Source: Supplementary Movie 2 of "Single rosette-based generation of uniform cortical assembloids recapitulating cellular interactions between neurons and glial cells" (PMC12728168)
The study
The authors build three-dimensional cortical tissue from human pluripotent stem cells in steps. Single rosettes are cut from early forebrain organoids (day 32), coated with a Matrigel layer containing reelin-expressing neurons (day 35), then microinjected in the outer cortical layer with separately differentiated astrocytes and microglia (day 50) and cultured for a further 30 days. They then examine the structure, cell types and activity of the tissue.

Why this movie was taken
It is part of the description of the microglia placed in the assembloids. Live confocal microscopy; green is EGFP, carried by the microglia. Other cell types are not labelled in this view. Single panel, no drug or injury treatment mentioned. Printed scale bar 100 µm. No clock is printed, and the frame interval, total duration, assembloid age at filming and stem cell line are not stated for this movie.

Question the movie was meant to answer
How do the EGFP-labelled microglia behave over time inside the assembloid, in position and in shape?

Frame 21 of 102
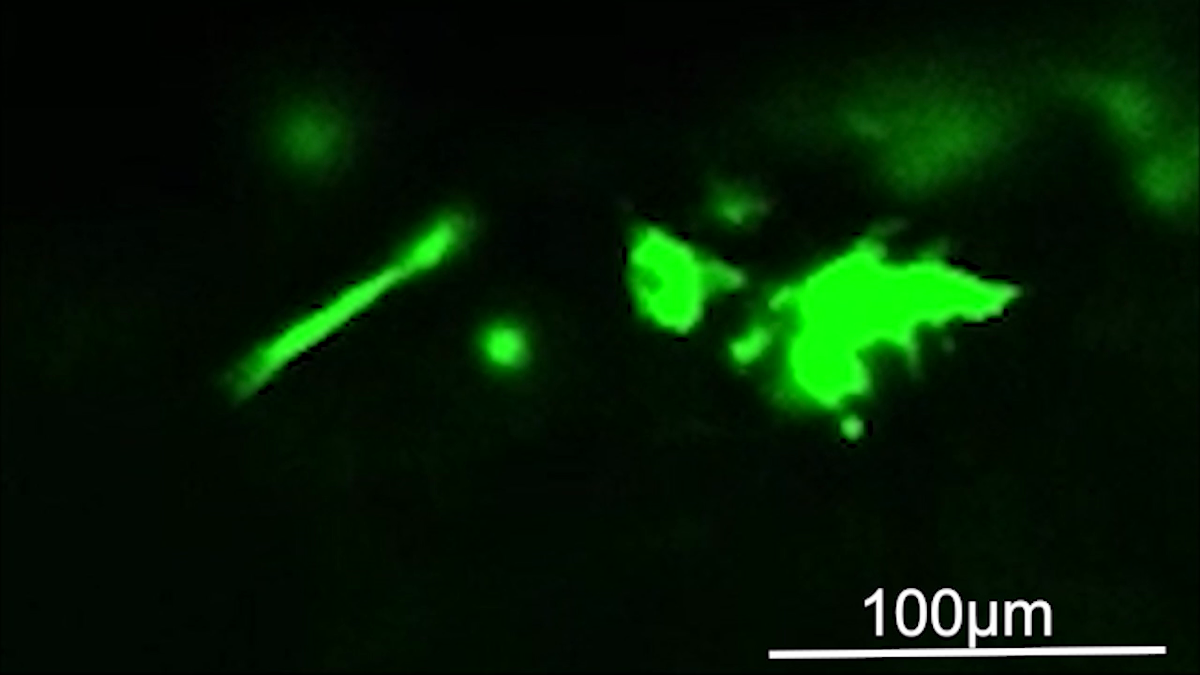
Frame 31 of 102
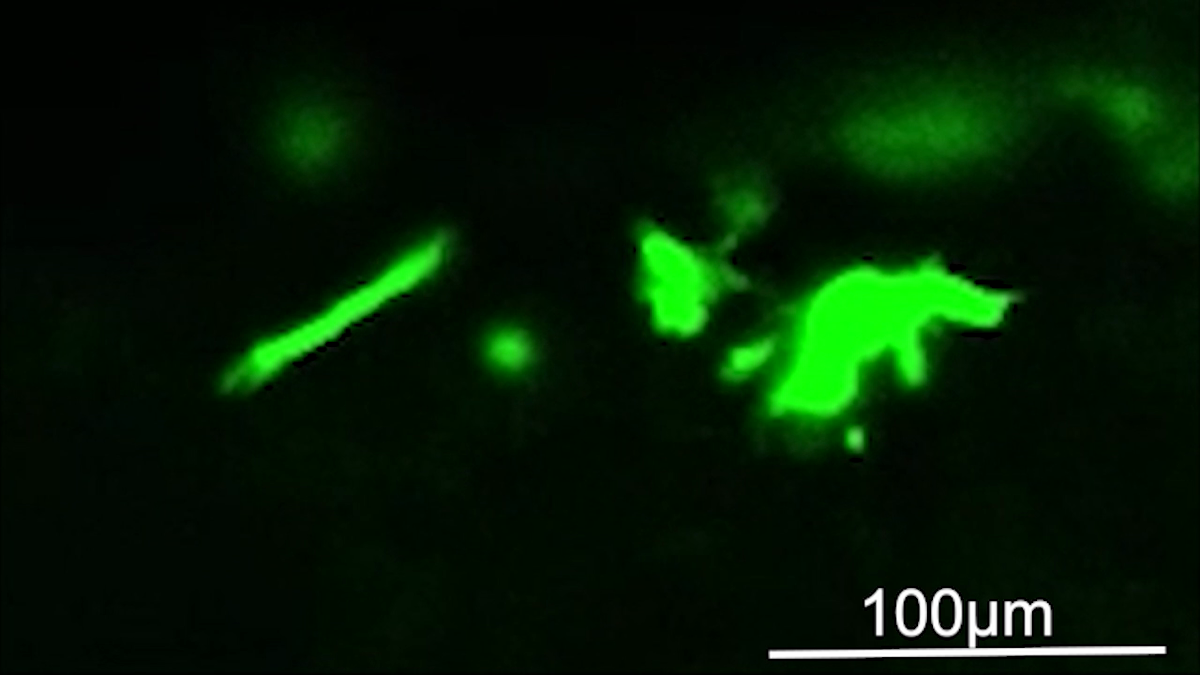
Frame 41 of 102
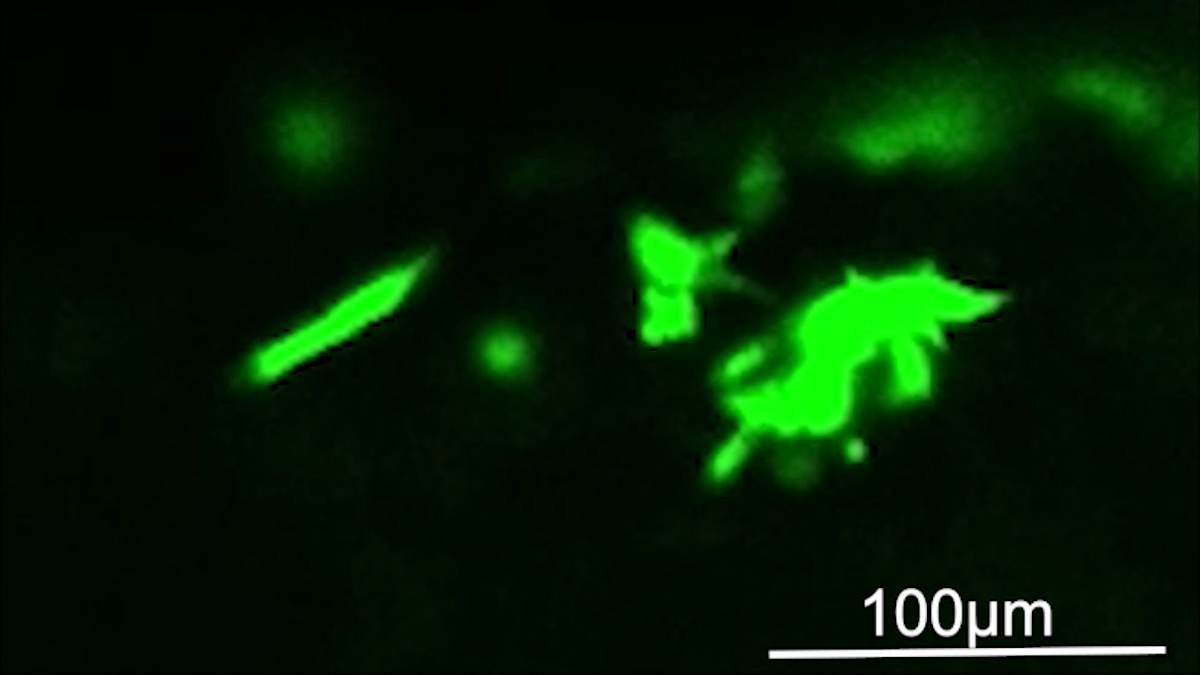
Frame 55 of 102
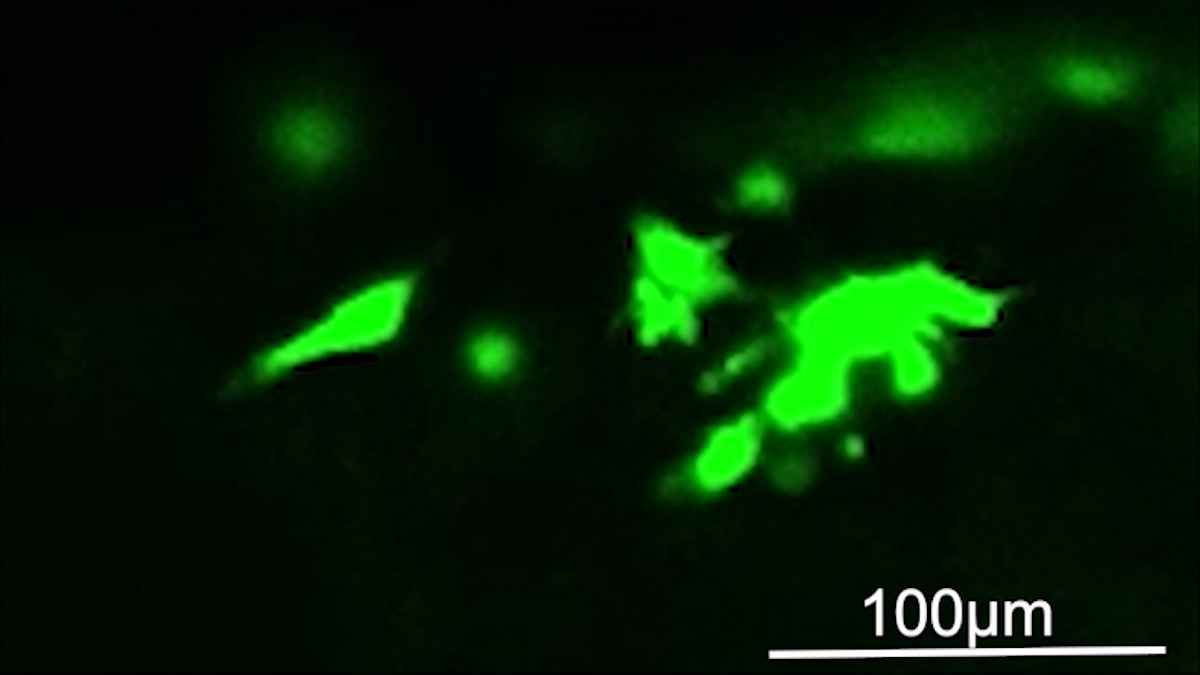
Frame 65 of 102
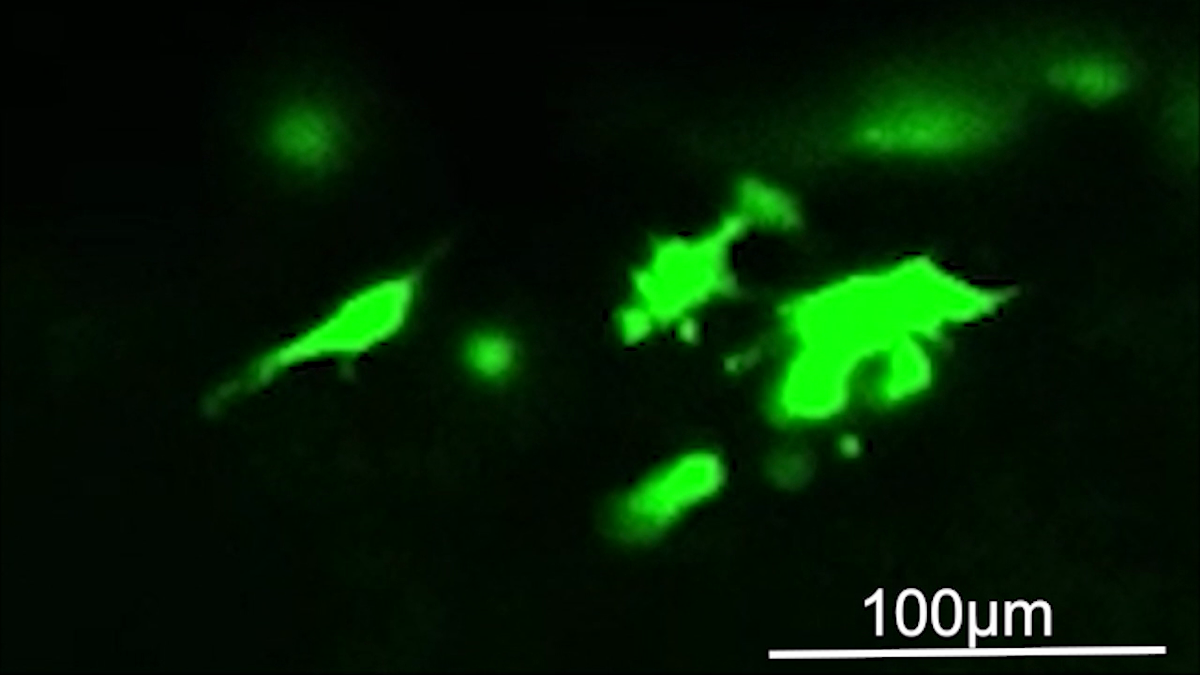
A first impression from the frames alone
A motile EGFP body emerges from the foot of the anchored cell, beginning as a separate dim patch. Seen: a dim patch appears a few micrometres away from the foot at frames 33-36, brightens and joins the ragged foot edge at 39-41, then takes that edge away as an elongated body by 45-47 and crawls off. Haze lay around the foot from about frame 19. Inference: a second microglia had been lying under or over the large cell and slid out. The blurred, dimmer front at 56-67 suggests it was also changing depth. Less likely alternatives are shedding of a motile, possibly anucleate fragment, or the end of an unseen division. The patch appearing before the join favours a hidden second cell, but a thin process of the large cell that fills at its tip would look the same.

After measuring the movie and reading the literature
A microglia-sized body leaves a larger one
In lab-grown human brain tissue, one cell-sized green body appears at the edge of a large green immune cell (or clump of cells), breaks away and crawls off while the large cell's visible area does not shrink, most likely because a second cell had been lying above or below it.

The tests that would settle this cannot be run: there is no nuclear marker or z-stack, and EGFP is clipped in every bright cell. What follows rests on one event, one body, in one movie.

What is seen. The file holds about 51 time points, each shown twice. A faint spot appears at the left corner of the large cell's foot at frames 29-33, brightens and becomes an elongated body by 43-47. Its link to the foot thins from 53 and is gone by 67. The body sends a dim front ahead, rounds to about 18 x 15 µm, moves about 32 µm between frames 45 and 83, and at the end puts out a new process back toward the large cell.

Two details of the first reading change. The patch was not clearly separate: light between patch and foot at 35-39 is four to five times the glow beside free edges. And part of the haze from frame 19 becomes a dim disk that stays put.

Why a second cell is favoured. If the large cell had shed the body, a loss of visible area might be expected. Its area changes by +36 µm² across the event (threshold 120), and a loss as large as the body, 220 µm² or more, occurs in 0 of 32 equal-lag comparisons. The body is soma-sized, stays bright and makes a new process. Its form resembles the paper's amoeboid microglia. That it entered from another depth is inference.

What speaks against. The link exists from the patch's first clear frames. Up to 112 of 289 µm² of the body lies on old foot edge. The area test is weak at the lowest threshold and has no independent positive control; area is not mass. The small neighbour also grew by about 110 µm², and the left cell shrank 5-10% while top-right haze dimmed, so a slight depth shift is possible. I put the second cell at 75%, a shed piece at 9% and late daughter parting at 9%.

In print. The paper says only that microglia move actively. It injects 2,000 microglia at six sites, shown as dense groups, so crowding is expected. The nearest opened paper describes mouse microglia leaving close contact with neurons, process first and soma after; human microglia also disperse in organoids. New here is one example of departure from another microglia. No other movie shows microglia over time. Interest is low.

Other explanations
1. Shed motile fragment of the large cell, including a process whose tip fills and then detaches, about 9%. For: tether at 33-39, shared edge, gradual neck. Against: soma size, no area loss, a new process at 99-101. Area is not mass, so a thick cell could lose volume without losing area; not excluded.
2. Late parting of daughters after an unseen division, about 9%. For: thinning neck, soma-sized product. Against: the large partner stays spread throughout, no rounding seen. Division before frame 1 or out of plane cannot be excluded.
3. Focus shift or editing making an existing body visible, about 4%. For: the left cell shrinks 5-10% and top-right haze dims. Against: top-left blob stays near 16-20, and the body moves about 32 µm relative to its neighbours.
4. Debris or a dead cell carried passively, about 3%. Against: leading front, shape changes and a new process.

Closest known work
Nearest: PMC12157537 (passages opened; published as PMC12782555, seen in search only). Reactive microglia in prion-infected mouse slices move their bodies, pause in body-to-body contact with neurons, then leave, process first and soma after, at 13-19 µm/h. Same: soma follows a process after close contact. Differs: mouse disease tissue, contact with neurons. Left as new: one example of departure from another microglia in a human assembloid.
PMC13365027 (passages opened): a mobile subset of microglia in aged mouse slices. Differs: mouse, ageing.
PMC12606696 (passages opened): human EGFP+ microglia migrate into cerebral organoid slices and disperse; later somata are stationary. Differs: no separation event in those passages.
PMC13193015 (passages opened): rat cortical microtissue, microglia mostly stationary, clustering after LPS. Differs: clustering, not departure.
PMC13419584 (abstract only): motile anuclear neutrophil cytoplasts in lung; a lead for the fragment rival only.

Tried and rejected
- Summed EGFP in the large cell against the body: not usable, clipped at 255.
- Earlier positive control withdrawn: the fall from 1523 to 1185 µm² between frames 3 and 7 is a connected mask splitting at the small neighbour, so it does not show that the area test can sense a departure. It was replaced by the equal-lag comparison, which has no independent positive control.
- Total bright area 1959 to 2557 included the top strip with out-of-focus cells; replaced by a check.
- Haze from frame 19 as an early sign of the body: part resolves into a stationary disk.
- Row-minimum seam profile and dim-disk window: windows misplaced, discarded.
- Red and blue channels: mostly outlines, no extra detail.
- Speed: no frame interval found.

